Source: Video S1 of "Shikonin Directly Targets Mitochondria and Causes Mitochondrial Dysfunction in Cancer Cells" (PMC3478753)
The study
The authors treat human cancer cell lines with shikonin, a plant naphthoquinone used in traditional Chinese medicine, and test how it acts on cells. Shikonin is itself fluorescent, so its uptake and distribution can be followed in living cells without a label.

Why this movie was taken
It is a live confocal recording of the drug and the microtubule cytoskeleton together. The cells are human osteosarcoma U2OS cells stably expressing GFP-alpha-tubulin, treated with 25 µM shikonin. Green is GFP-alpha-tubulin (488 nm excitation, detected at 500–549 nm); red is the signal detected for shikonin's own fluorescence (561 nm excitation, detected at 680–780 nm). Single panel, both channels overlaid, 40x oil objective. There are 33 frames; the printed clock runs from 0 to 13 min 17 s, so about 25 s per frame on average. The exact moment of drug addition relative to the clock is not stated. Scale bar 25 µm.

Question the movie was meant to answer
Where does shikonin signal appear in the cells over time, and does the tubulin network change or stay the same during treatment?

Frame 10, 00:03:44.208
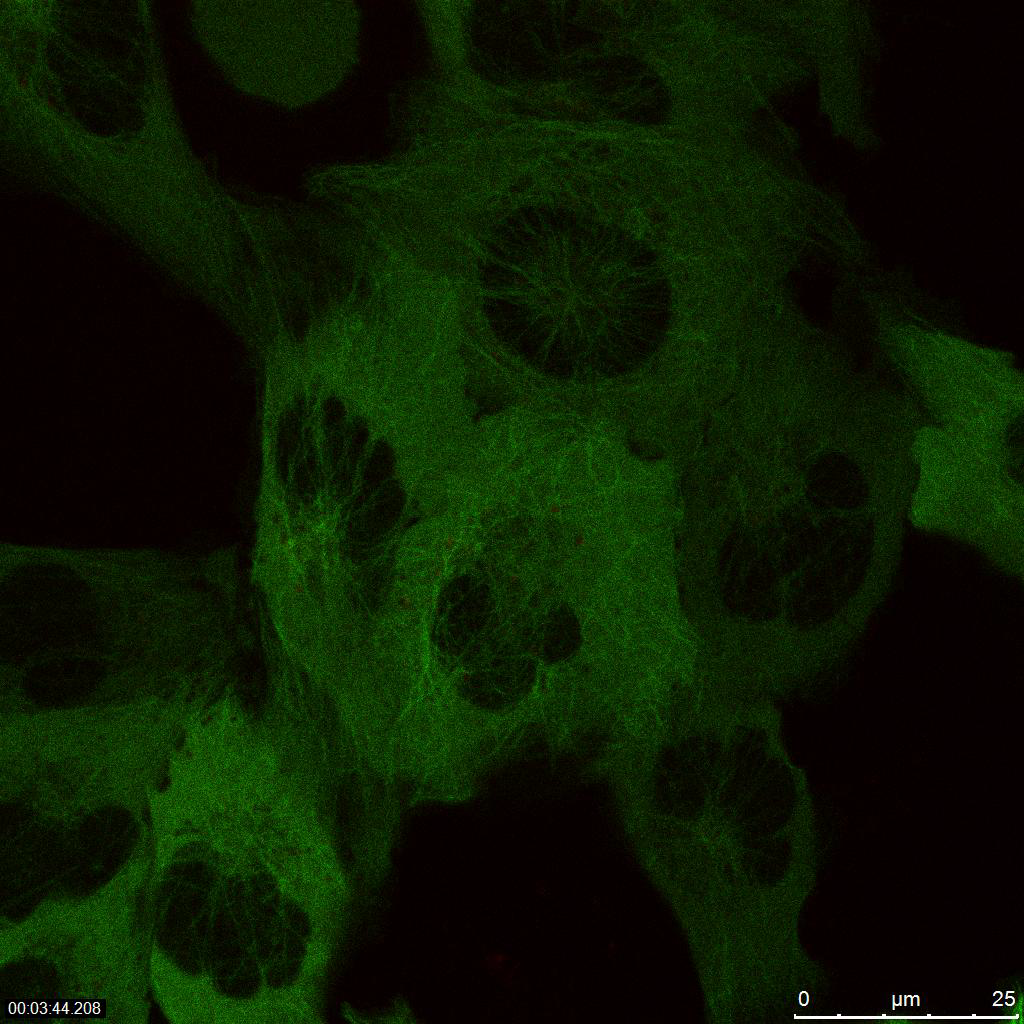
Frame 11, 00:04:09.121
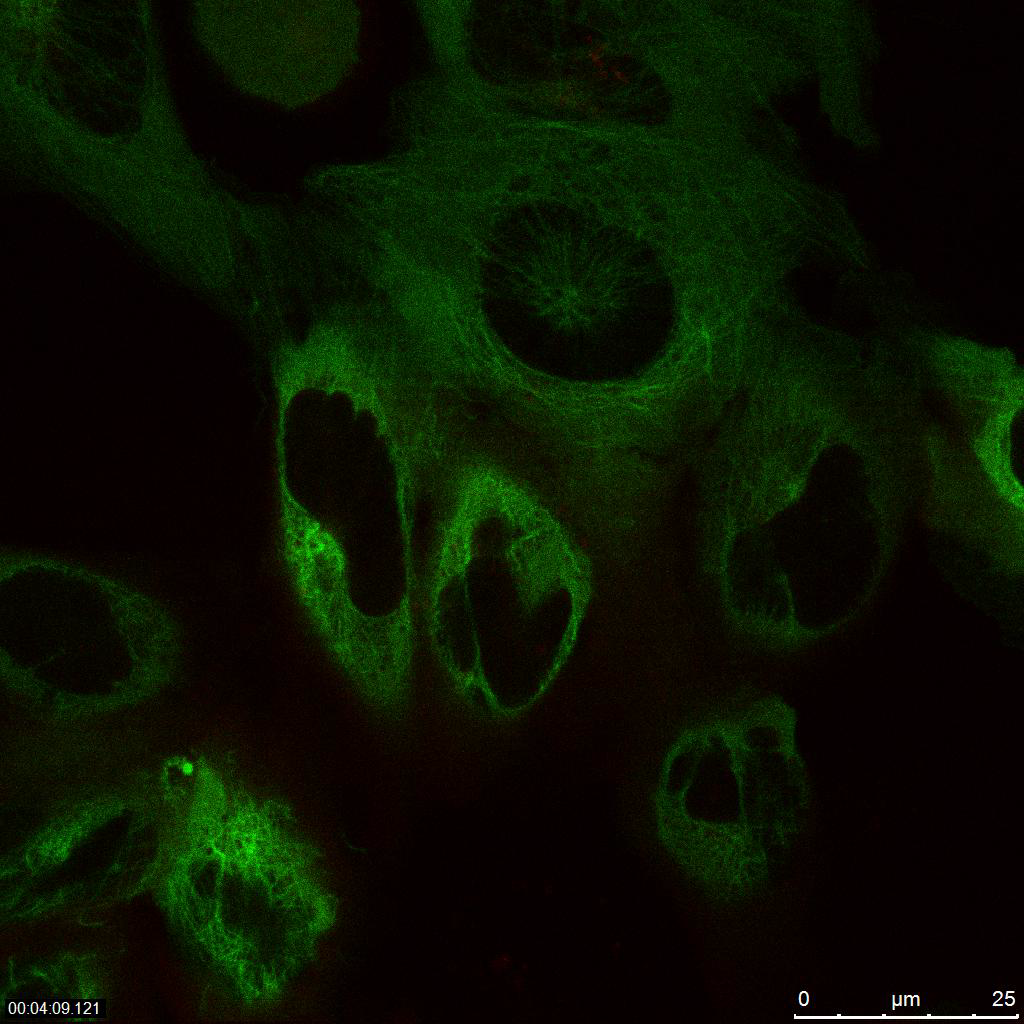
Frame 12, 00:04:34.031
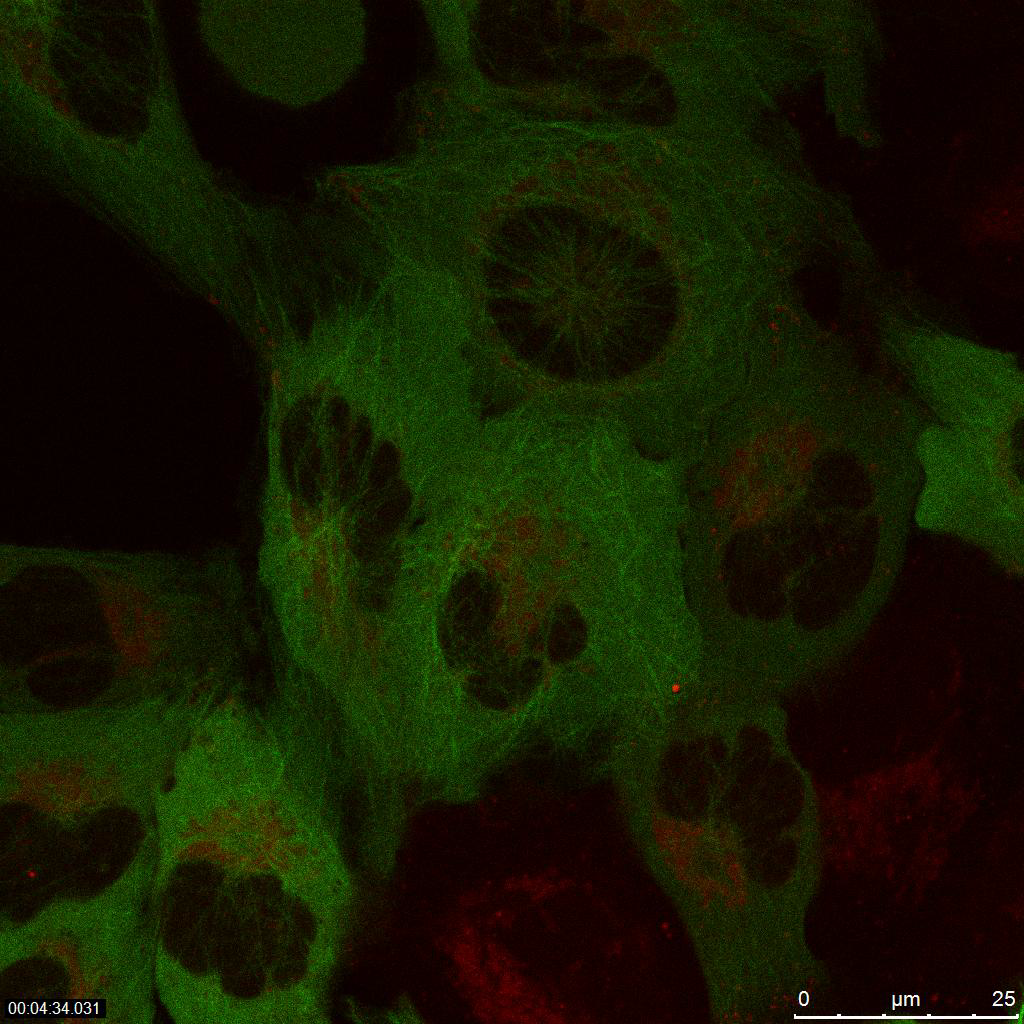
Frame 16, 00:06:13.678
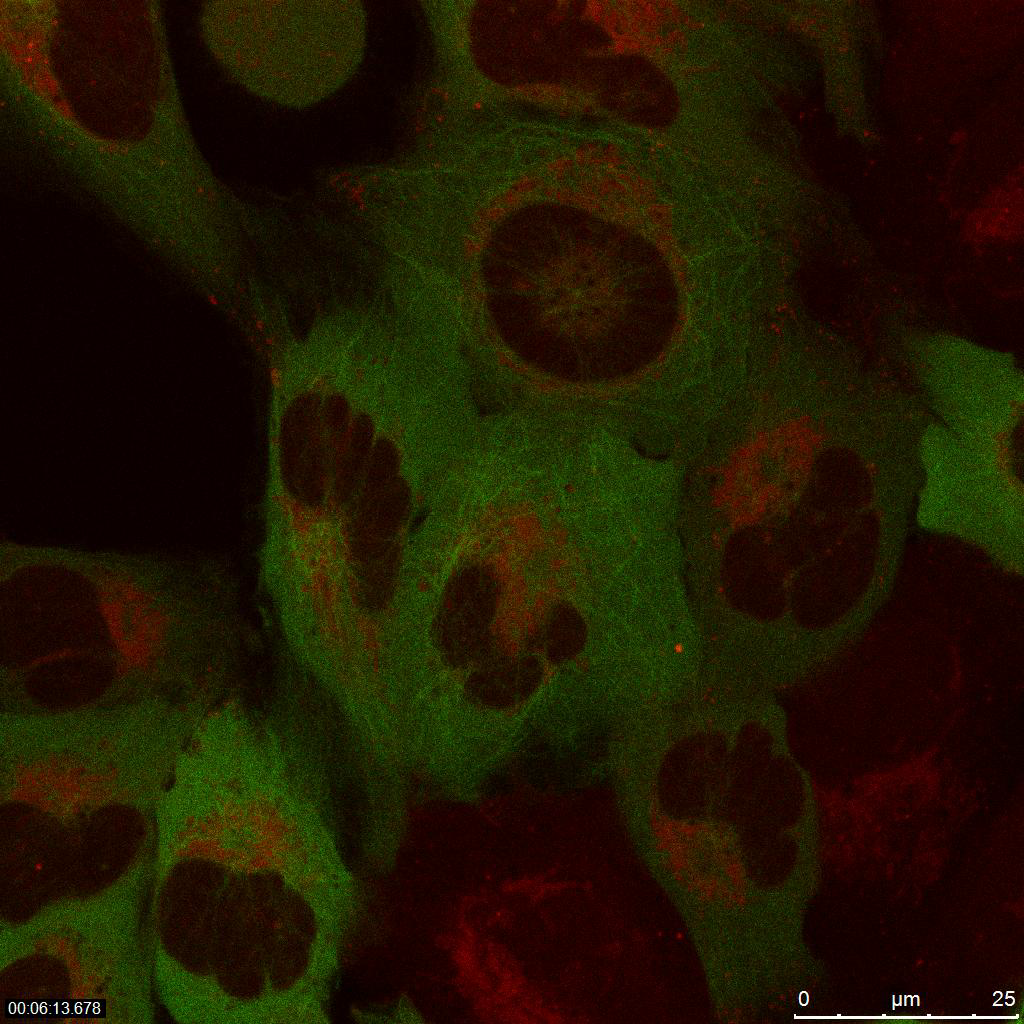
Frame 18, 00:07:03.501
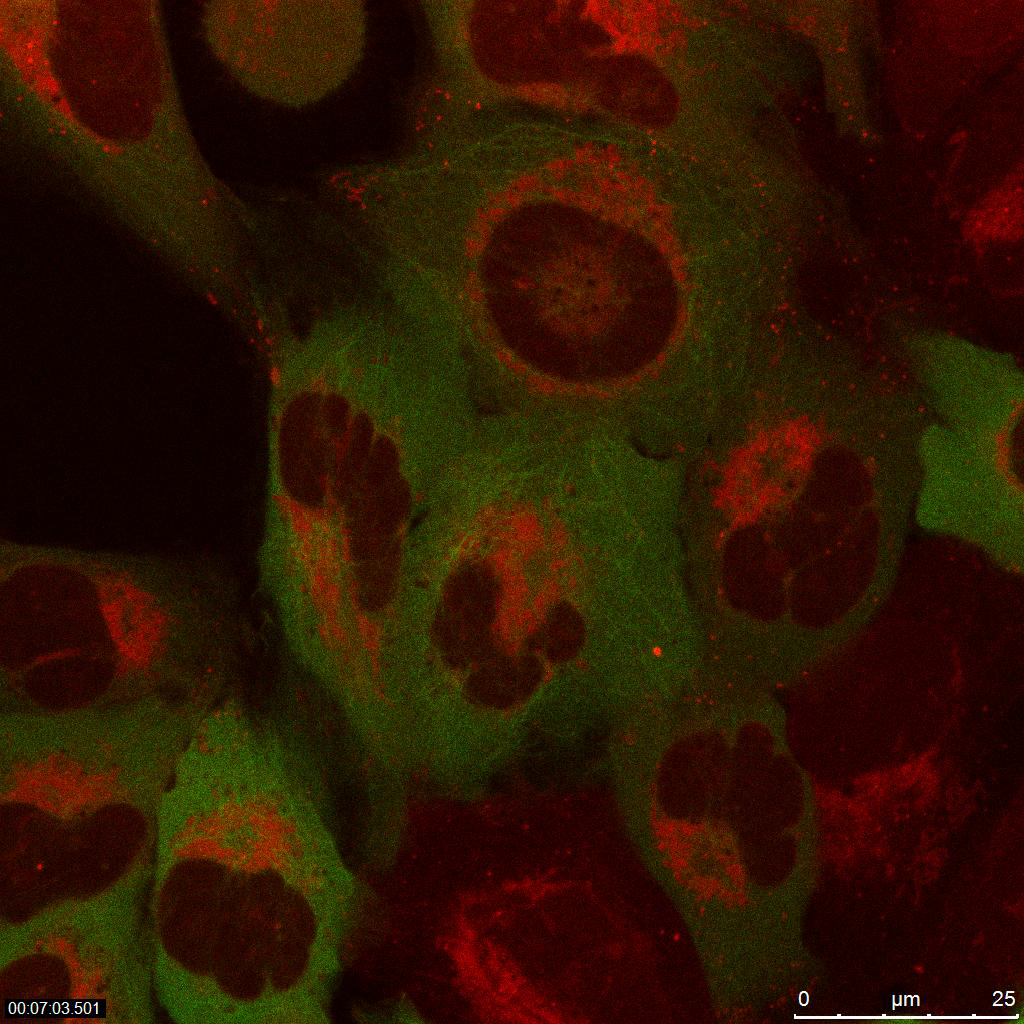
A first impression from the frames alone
Individual filaments may freeze in place before they disappear. Frames: before drug, filaments change course from scan to scan. After first drug entry, a hooked filament group in the central lamella seems to keep nearly the same shape and place over several scans (clearest at about 4:58-6:13), before the lamella turns to haze. Established: interphase microtubules normally grow or shrink by micrometres in 25 s. Inference: loss of dynamics may precede loss of polymer, which would agree with the disappearance of GFP-EB3 comets in the companion recording. This is a visual impression from small, noisy frames.

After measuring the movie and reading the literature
Drug slows microtubule remodelling before the filaments fade
In one movie, in 9 of 9 cells measured, the microtubule pattern changed more slowly from scan to scan in the two minutes after the drug shikonin arrived than before it (slowed, not frozen), while most filaments were still visible; no untreated-addition control exists.

What is missing comes first. There is no vehicle-addition movie, so the drug is not proven to be the cause, and 25 s sampling cannot show filament tips. Two tests went against the first reader: adjacent-scan correlation did not rise (lamella about 0.53 before and after), and the hooked filament was already in place in frames 7-10, before drug signal appears at frame 12. The hook holds its shape through frames 12-16 and fades by frame 19, but it is probably just a long-lived filament.

The broader claim survives in a narrower form. Adjacent-scan correlation is dominated by image noise, so I divided correlation three scans apart by correlation one scan apart, on an image filtered for lines. In frames 12-17 this persistence exceeds frames 5-10 in 9 of 9 cells, and every pre-drug window in 9 of 9. With late static tubulin patterns and the red image removed, it is still up in 9 of 9 and above all pre-drug windows in 8 of 9. Unselected tiles agree, 0.74 to 0.81. The effect is modest: the lamella first pointed to is marginal (0.79 to 0.85), a cruder filter gave overlapping intervals, and there is a faint pre-drug drift (0.70 to 0.74, p=0.09). Correlation keeps decaying, so turnover is slowed, not frozen.

Is polymer still present then? Filaments are visible in frames 12-17. Line signal with static patterns removed is 77-97% of its earlier value at frames 12-14 in 7 of 9 cells and declines later, but the other 2 rise without explanation and the late decline is partly built into the method. Slowing before loss is thus likely, not shown; the two may overlap.

Focus is a limited worry: after correcting a 5-6 pixel jump, frame 10 matches frame 12 almost as well as frame 8 matches frame 10. Bleed-through is unlikely from shikonin's spectrum (Fig. 1a).

In the EB3 movie, a different cell line, comet steps shorten as red rises in 2 of 2 cells with enough comets. The source paper already states that slowdown and the later loss of filaments, with stills only in Figure 4. What it leaves out is that filaments themselves change less while still present. Suppressed dynamics is familiar from low-dose nocodazole, TH588 and Carba1. This is a small new case of a known kind, in nine cells of one movie, with cause and mechanism untested. The deciding experiment is vehicle and drug addition with tubulin and EB3 imaged together every 1-2 s.

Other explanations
1. Addition disturbance: cooling or flow from added medium. For: no vehicle control; frame 11 shows a disturbance; cold slows microtubules (established knowledge). Against: fading goes on for minutes as red rises. Cannot be excluded, about 15%.
2. Static non-filament texture raises persistence. For: contrast rises after frame 18, so late windows are unusable. Against: 9 of 9 cells still rise in frames 12-17 with late GFP and red patterns removed; Fig. 1a shows shikonin emission mainly about 560-620 nm, outside the 500-549 nm green window. Partial contributor, 15%.
3. Focal-plane change. For: frame 11 and the 5-6 px jump. Against: after shift correction frame 10 matches frame 12 nearly as well as frame 8 matches frame 10 (0.44 v 0.49, 0.43 v 0.49, 0.52 v 0.53; lamella 0.31 v 0.36). A small change remains possible; it might also explain the jump in line signal in the left cell (9.1 to 14.3). 10%.
4. Light exposure: faint pre-drug drift 0.699 to 0.737, p=0.09. Could supply part of the rise. 5-10%.
5. Hook is a naturally long-lived filament or bundle: about 65% for the hook alone; does not explain the field.
6. Disassembly with no slowing: should lower persistence, opposite to 9 of 9 cells. 5-10%.
(Rivals overlap; figures are rough judgements.)

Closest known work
Nearest: PMC3478753 (opened, source): same movies, EB3 slowdown and filament loss already stated. Left as new: only that the filaments themselves change more slowly while still present, measured in 9 cells.
PMC8657032 (opened, passages): TH588 and low-dose nocodazole reduce interphase dynamics and raise pause time in U2OS EB1-GFP cells; high doses depolymerise. Same kind; there dose separates the two effects, here time after one dose, and the drug differs.
PMC7463452 (opened, passages): Carba1, a destabiliser, lowers growth rate and raises pause in GFP-EB3 cells. Same kind, different drug.
PMC4647183 (search result only, not opened): ATP and microtubule dynamics in the HeLa lamella.
Ten searches (titles/abstracts only) found no other shikonin report of this.

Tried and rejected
Adjacent-scan correlation: noise-dominated and went against the claim in letter. Band-pass tiles: same direction but overlapping once patterns are removed; windows after frame 18 rejected (static texture), and template-removed windows 20-28 are circular. Angular kymograph: not readable at 25 s. Raw line-signal amplitude as a polymer measure: rejected, it rises as filaments fade. Nearest-neighbour comet distance: uninformative, replaced by three-frame linking with a mirrored null; linking after EB3 frame 65 rejected as noise, and the mean steps in a check include a noise tail, so a check uses steps under 10 px and the share under 4 px. In a check the comets in the third cell were too few. Checks returned no output.

